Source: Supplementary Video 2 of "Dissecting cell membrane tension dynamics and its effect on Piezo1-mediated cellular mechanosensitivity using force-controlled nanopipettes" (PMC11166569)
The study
The authors press a hollow AFM cantilever (FluidFM) with a cylindrical tip, 2 µm opening, onto single adherent human foreskin fibroblasts (HFF-1), controlling indentation force and suction separately, while imaging calcium or membrane tension.

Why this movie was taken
It is a control for membrane integrity. One cell is indented (25 nN in the matching figure) and then aspirated at 800 mbar, a pressure chosen with the intention of rupturing the membrane; the usual test stimulus is 200 mbar. Green is the cytosolic calcium dye Cal520 (brighter when calcium rises), loaded into all cells. Red is SR101, a membrane-impermeable dye in the pipette solution. Widefield, ×40 objective, 37 °C. The first frame shows only green and the last only red; how the channels are ordered in between is not stated. No clock, scale bar or labels are visible in these two frames. Acquisition is given as 50 ms per frame, but playback timing is not stated.

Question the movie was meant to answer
What happens to the green and red signals, in the stimulated cell and elsewhere in the field, during this strong stimulus?

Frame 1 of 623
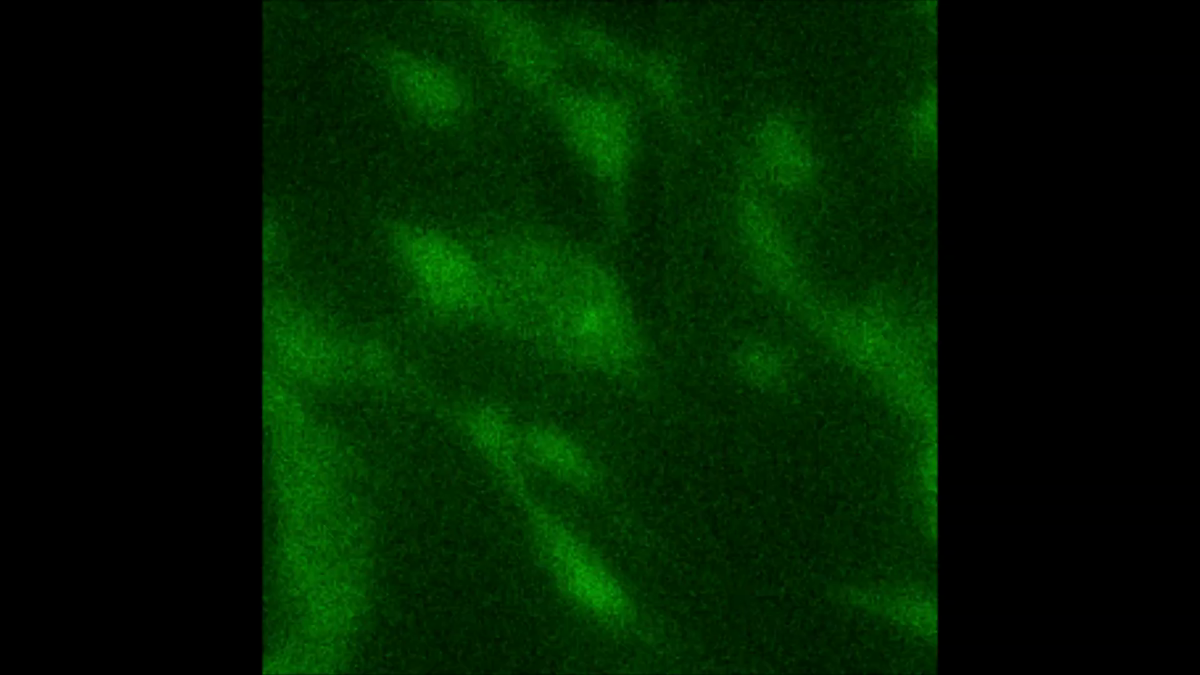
These human foreskin fibroblasts appear to be at or near resting calcium: Cal520 glows weakly in every cell, and no cell stands out with the strong signal expected of a calcium surge. The cells are spindle-shaped or spread, some touching or overlapping. Their middles look brighter than their extensions, probably because widefield collects more dye where the cell body is thick, so this is not evidence of local calcium differences.

A resting fibroblast typically holds cytosolic calcium near 100 nM, against about a millimolar outside, by pumping it out or into the endoplasmic reticulum. Any opening in the membrane therefore lets calcium rush in. Piezo1 is one such gate, opened by membrane tension, and the actin cortex beneath the membrane shapes how far that tension spreads.

Pressing and then suction at 800 mbar will test whether the membrane stretches or tears. Channel opening should raise Cal520 while excluding SR101; a tear large enough could admit SR101 and let Cal520 escape. Neighbours might respond through released ATP or gap junctions.

The target is probably the broad central cell. A straight-sided, faintly darker band, probably the cantilever's shadow, already reaches its edge, and the cell carries a weak Cal520 spot that could mark the tip. Contact itself cannot be judged. With no SR101 view here, membrane integrity is also still untested.

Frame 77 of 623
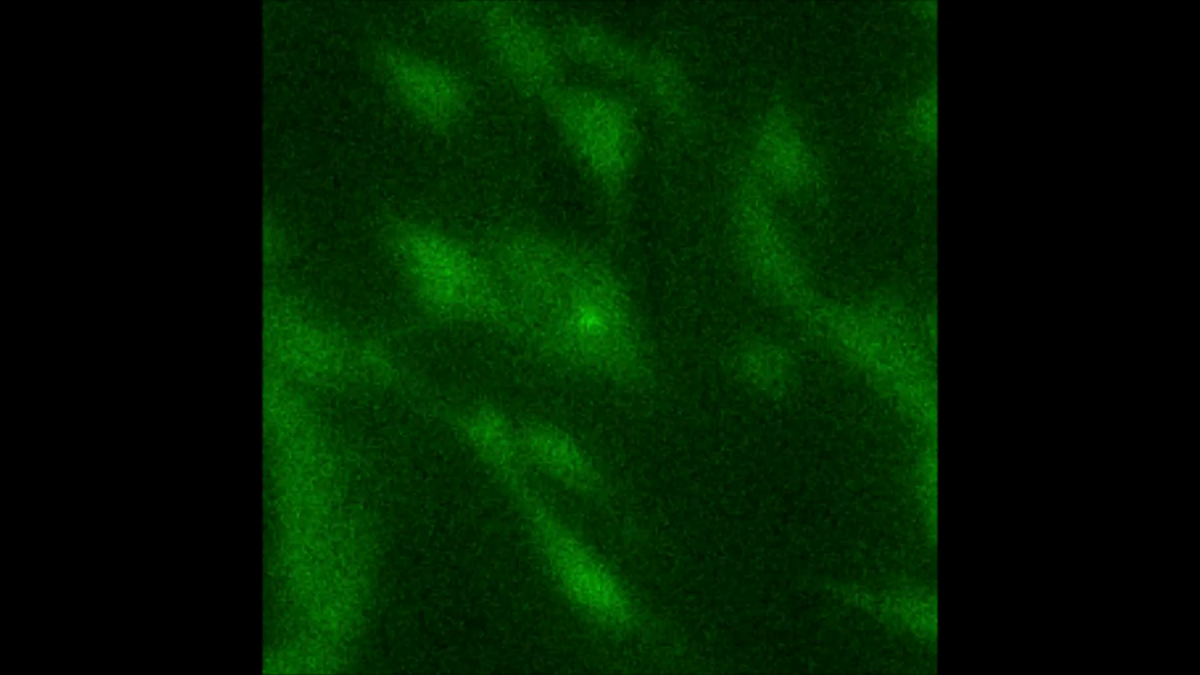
The centrally placed, broadly spread fibroblast is developing a small, confined Cal520 signal over its body, while the rest of that cell and its neighbours stay near their starting level. The spot was faint at the start, then strengthens gradually and persists without spreading, so this is not yet a cell-wide calcium surge. Contact may have begun before the recording did.

This is probably the pipette site. My preferred guess is that suction is drawing membrane and dye-filled cytoplasm up into the opening, putting more dye in the light path without any change in calcium. A local calcium rise is also possible: influx through stretched Piezo1 or a small leak, held in place by buffers and pumps. Dye concentrated in an organelle, or a focus shift as the cell is pressed, could contribute too.

Neighbours show no sign of receiving a signal. Without an SR101 view, rupture remains untested.

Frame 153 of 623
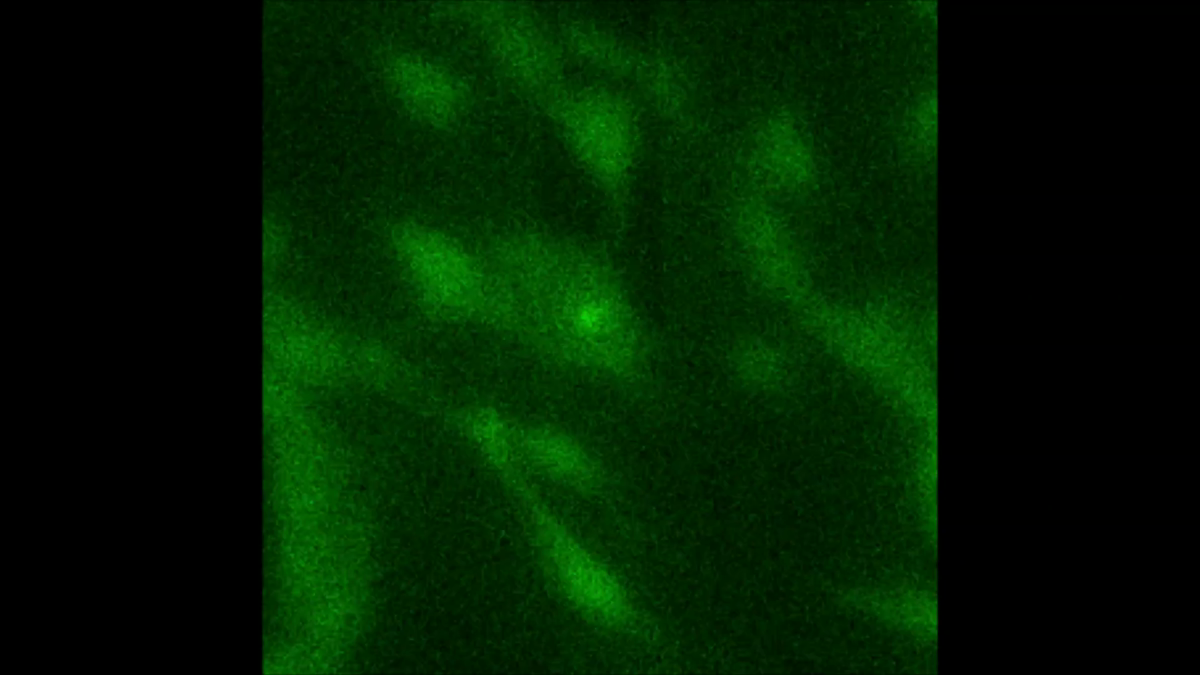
The target fibroblast is holding a nearly steady, local Cal520 signal and still shows no cell-wide calcium surge. The spot stays in place and is at most slightly broader, with a weak halo in the surrounding cell body that is hardly larger than the flicker between frames. The rest of the cell and its neighbours stay near baseline.

This plateau is informative. Calcium and its dye normally spread across a few micrometres within about a second, so a single puff should fade. If each frame is 50 ms, this interval lasts nearly 4 s, which favours either a fixed pocket of dye-filled cytoplasm or a small, continuous influx balanced by buffering and pumping.

My earlier preference for suction went too far: indentation alone could push cytoplasm into the opening, and full aspiration may not have begun. The lack of a surge argues against a large tear so far, but SR101 entry remains unseen and untested.

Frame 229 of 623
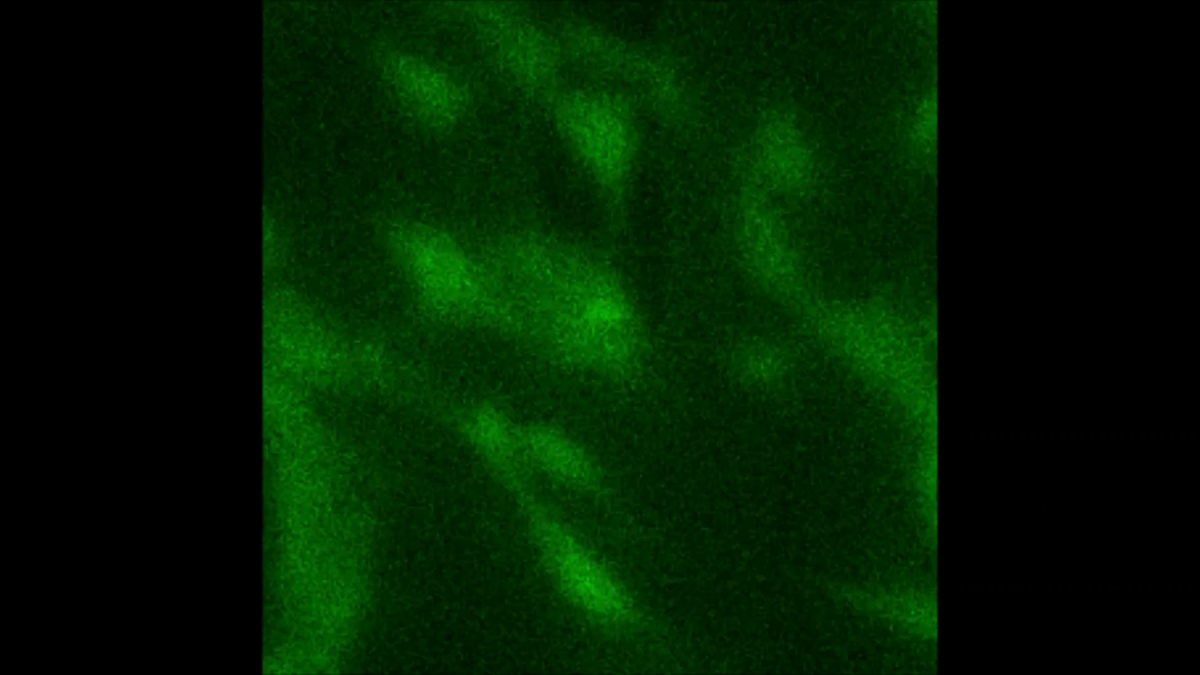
The target fibroblast still has no cell-wide calcium surge, but its local Cal520 signal is losing its sharp peak. The spot broadens, fades and creeps steadily toward the nearby cell edge while neighbouring cells hold their places, so field drift does not explain the movement. Any brightening of the surrounding cell body barely exceeds the flicker.

Calcium spreading from a closed leak could blur a spot, but this slow sideways shift fits better with the pipette moving as load changes, probably because a tilted cantilever slides when it bends. The cytoplasm pocket I favoured would then be shifting or flattening. The tip itself might also reflect or guide Cal520 light, making a spot without any cellular response, so my earlier notes were too confident that contact had occurred.

Sustained Piezo1 influx now has less support, though weak local entry remains possible. Neighbours stay near baseline, with no sign of a relayed signal, and SR101 exclusion is still untested.

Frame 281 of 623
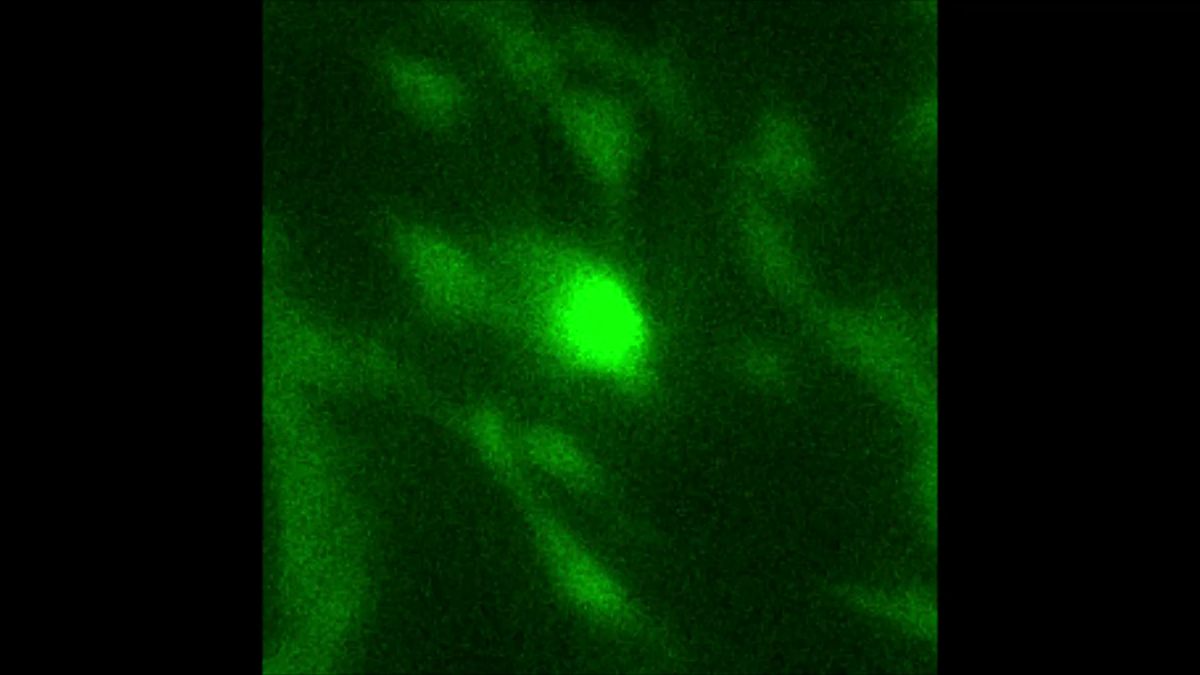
The target fibroblast is now taking a large calcium load, starting at the suspected pipette site. Cal520 stays low until just after frame 255, then climbs steeply at the old spot and spreads outward, filling the nearby end of the cell and grading off into the rest of its body. At 50 ms per frame, this takes about 1.3 s. The signal now saturates, so neither peak calcium nor a true front can be read.

The abrupt start probably marks the suction step. Calcium seems to enter faster than buffers and pumps can clear it, then diffuses inward. A membrane tear, massed Piezo1 opening, or either amplified by store release could all do this; the intended rupture pressure makes a tear plausible, but without SR101 it is unproven. The surge's origin makes real contact there likely, so my last note leaned too far toward an optical spot. Neighbours do not brighten, so no relay is visible yet.

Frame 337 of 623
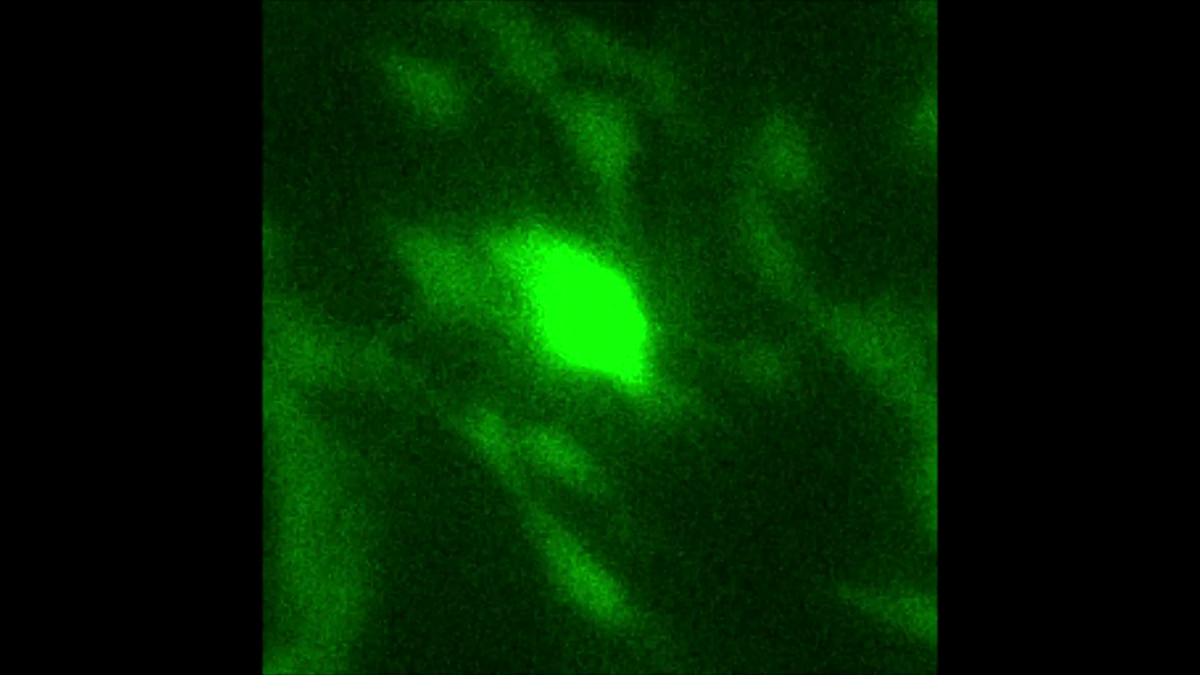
The target fibroblast is still gaining calcium, and the load is working its way from the pipette end through the cell body toward the far end. The saturated Cal520 region grows steadily and without a pause, and the tapering tip beside the pipette site also fills. At 50 ms per frame this takes about 2.8 s. Entry, perhaps with store release, therefore still outpaces clearance; a brief puff would have begun to shrink.

The graded, gradual advance suits calcium diffusing from a persistent source while buffers slow it, although store release could help carry it. The saturated edge marks only where the camera reaches its limit, so its speed is not that of a calcium wave.

The cell shows no net Cal520 loss, which speaks against a wide rupture draining it, but saturation could hide a modest leak. Piezo1 influx and a small tear both remain possible. The adjoining fibroblast stays near baseline, so no calcium signal has visibly crossed through gap junctions or ATP.

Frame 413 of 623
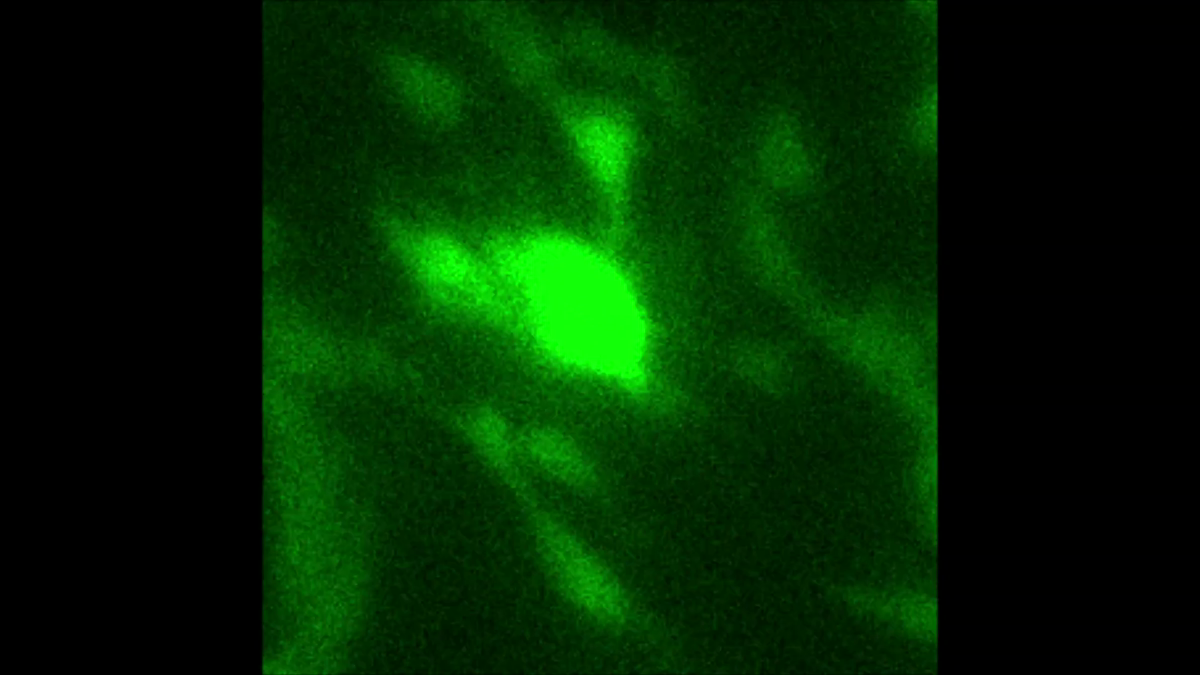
The target fibroblast's calcium surge is now followed by responses in two neighbours, the first sign of signalling between cells here. The cell with a thin process reaching the target goes first: Cal520 rises at the process base around frame 359 and in its body from about 371. The adjoining fibroblast follows, from its contact side around 375–385 to its body near 389 and far end near 395. At 50 ms per frame, these delays are roughly 5 s and 6–7 s after the target's surge began.

This contact-first order suggests gap junctions passing calcium or IP3. Gingival fibroblasts do pass dye through connexin-43 junctions [PMC4293150]. The target's glare adds a haze, but its slow growth cannot explain these delayed rises.

Contact does not explain everything. A cell cut off by the edge of the field, far from the target, brightens earlier, from about frame 335, peaks some 30% above rest near 375 and falls back. A second edge cell starts climbing near 365. Cells lying between them and the target stay flat, which argues against a simple spreading front of ATP; spontaneous activity, patchy ATP sensitivity or links outside the view are all possible.

The target's saturated region stops growing near frame 371. Its pipette-side tip already dims slightly while its far end still fills. None of this distinguishes Piezo1 influx from a tear.

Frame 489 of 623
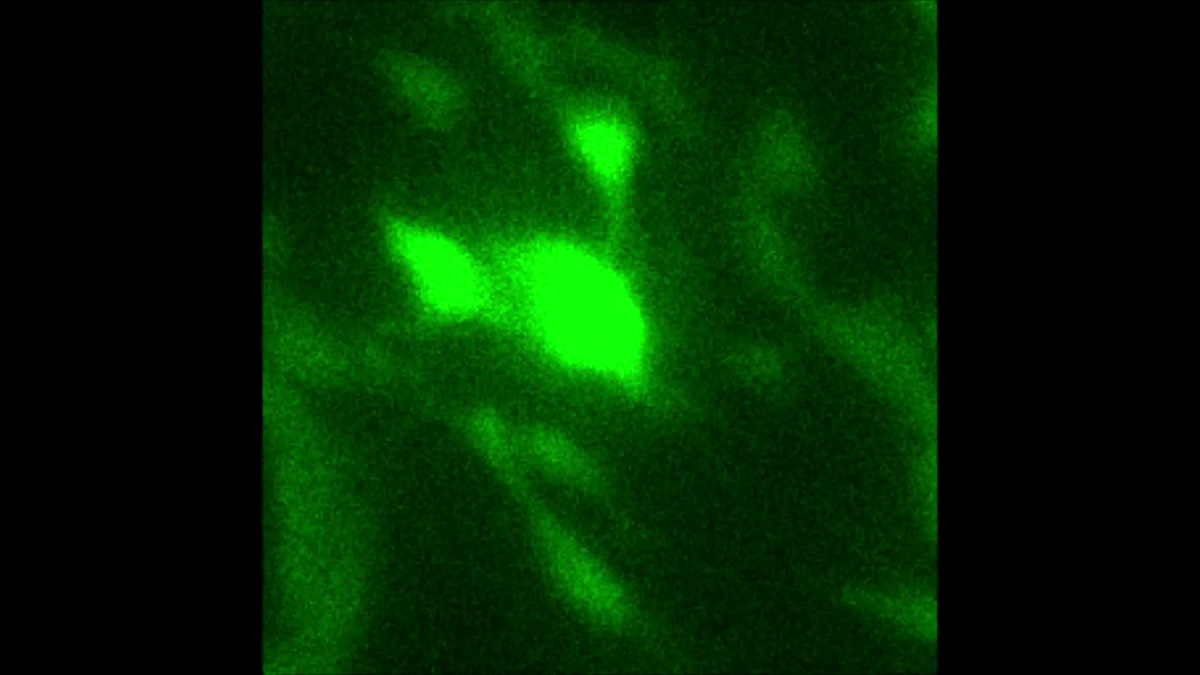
The two neighbours touching the target now bring their own calcium to a high level, while the target's surge begins to ease. The adjoining fibroblast rises steeply until about frame 451, roughly 2 s at 50 ms per frame, filling its body and then its far tip; the cell with the thin process follows a similar course. Both then stay near saturation, which hides most later change.

The adjoining cell's body outshines the side facing the target, but it did so at rest too, and relative to rest the two rise about equally, with the far end lagging. That fits a signal entering at the contact and crossing the cell. It neither requires nor excludes store release triggered by IP3 or calcium.

The two edge cells diverge. One keeps climbing to nearly 50% above rest around frame 461 and holds. The other sinks to within about 10% of rest, then rises a second time. A repeated rise is more like an oscillation than one pulse of ATP, though either cell could also have been provoked by it. Cells between them and the target remain flat.

The target's saturated area shrinks by about a tenth from frame 431. Its dimming runs round the whole margin and is weakest along the lower edge. Pumps may be overtaking entry, but Cal520 leakage or bleaching could do the same. The interior stays saturated, so entry may continue.

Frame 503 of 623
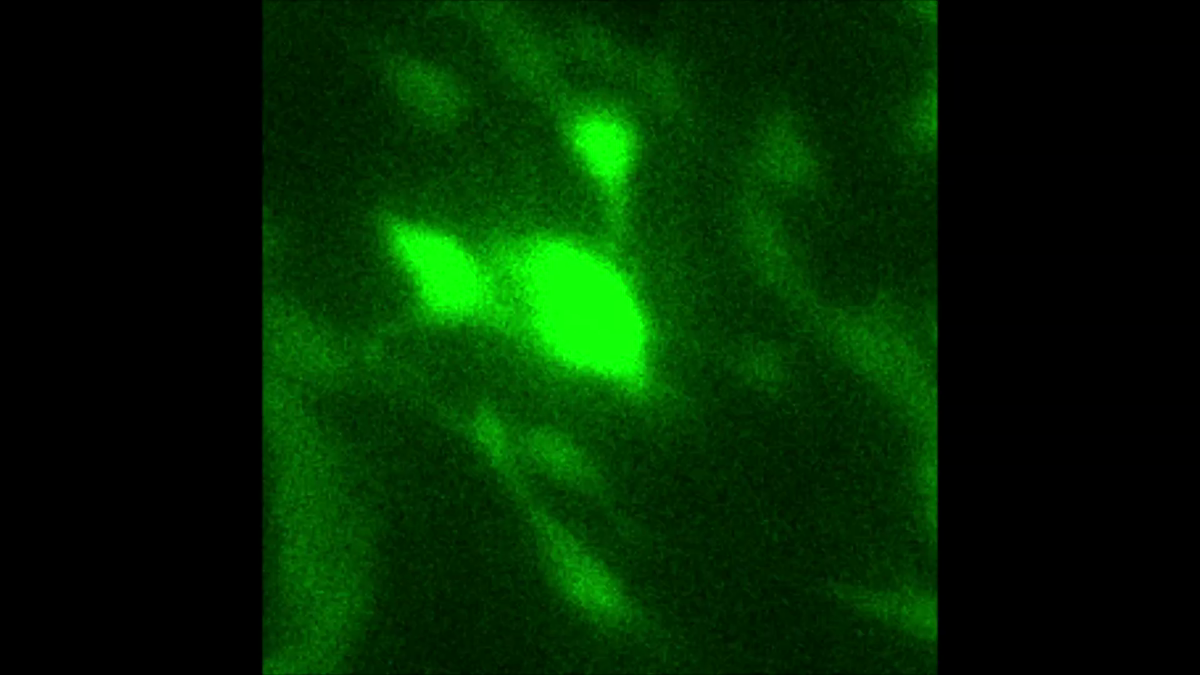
The three responding fibroblasts in contact hold their calcium high. At 50 ms per frame this interval is only about 0.7 s, and pumps usually need several seconds or more to clear a large calcium load, so the pause is no proof that entry or store release continues. The target's slow retreat is consistent with continuing at its earlier pace, but the interval is too short to be sure. The target also shows no sudden Cal520 loss, although saturation could hide a modest one.

About 12 s after the target's surge began, most cells without visible contact are still near baseline, while the two responding cells at the edge of the field stay above rest. ATP from the target could probably diffuse tens of micrometres in that time. The silence of cells lying closer than the two edge responders is hard to explain by ATP alone, unless receptors or sensitivity differ strongly between cells. Contact therefore remains the better explanation for the touching neighbours, and the edge cells stay unexplained. SR101 is still not visible, leaving Piezo1 influx and a tear unresolved.

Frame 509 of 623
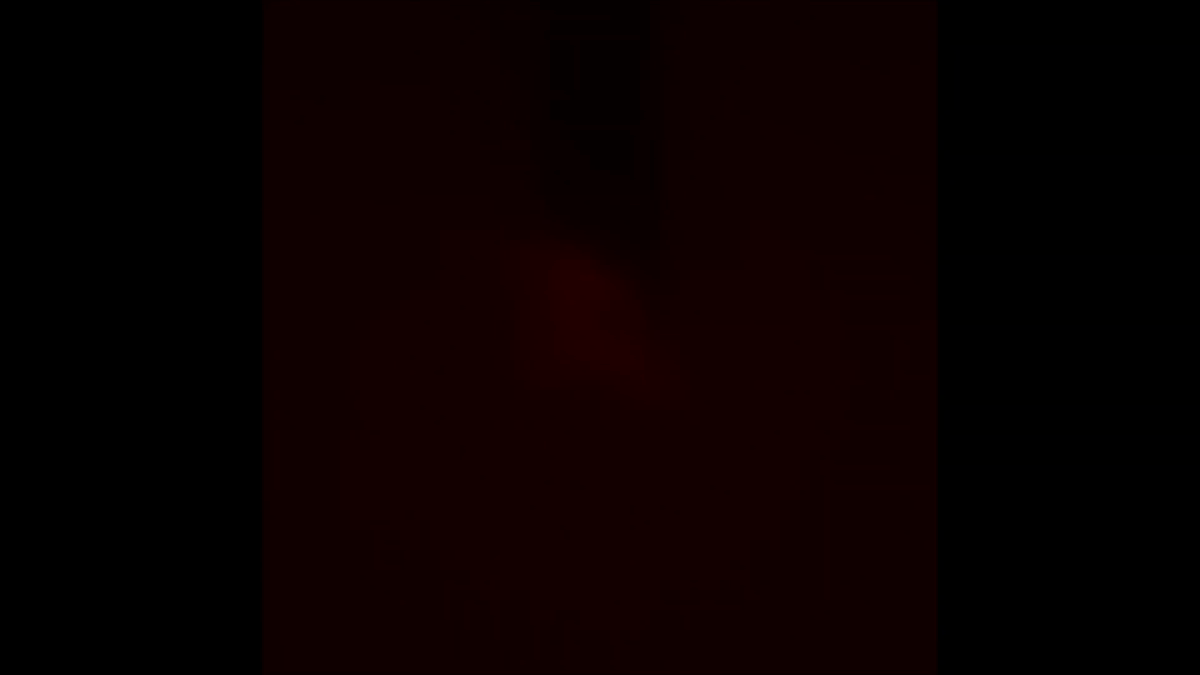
The target fibroblast probably now contains SR101, the first sign in this movie that its membrane has been breached. After a short blank, the view has switched to the SR101 channel, and a signal follows the shape of the target's body rather than a single point at the tip. A dark strip, probably the cantilever's shadow, ends beside the cell, supporting this as the pipetted one. The neighbour with the thin process lies beneath that strip.

A membrane-impermeable dye should not pass through Piezo1, so a tear becomes the more likely source of at least part of the calcium surge. Connexin or pannexin hemichannels are a rival route: SR101 is reported to enter oxygen-starved neurons that way [PMC3506634].

The adjoining fibroblast, despite its saturated Cal520, has no distinct SR101 signal. In the study's recordings of an intact cell and of high indentation, strongly calcium-loaded cells also show no cell-shaped SR101 signal when that channel appears. Both argue against Cal520 bleed-through, if exposure and display are comparable. Dye on the target's surface remains possible.

The channel change includes a fade-in and perhaps a jump in time, so neither entry speed nor timing can be read. My earlier argument against a wide rupture now carries less weight.

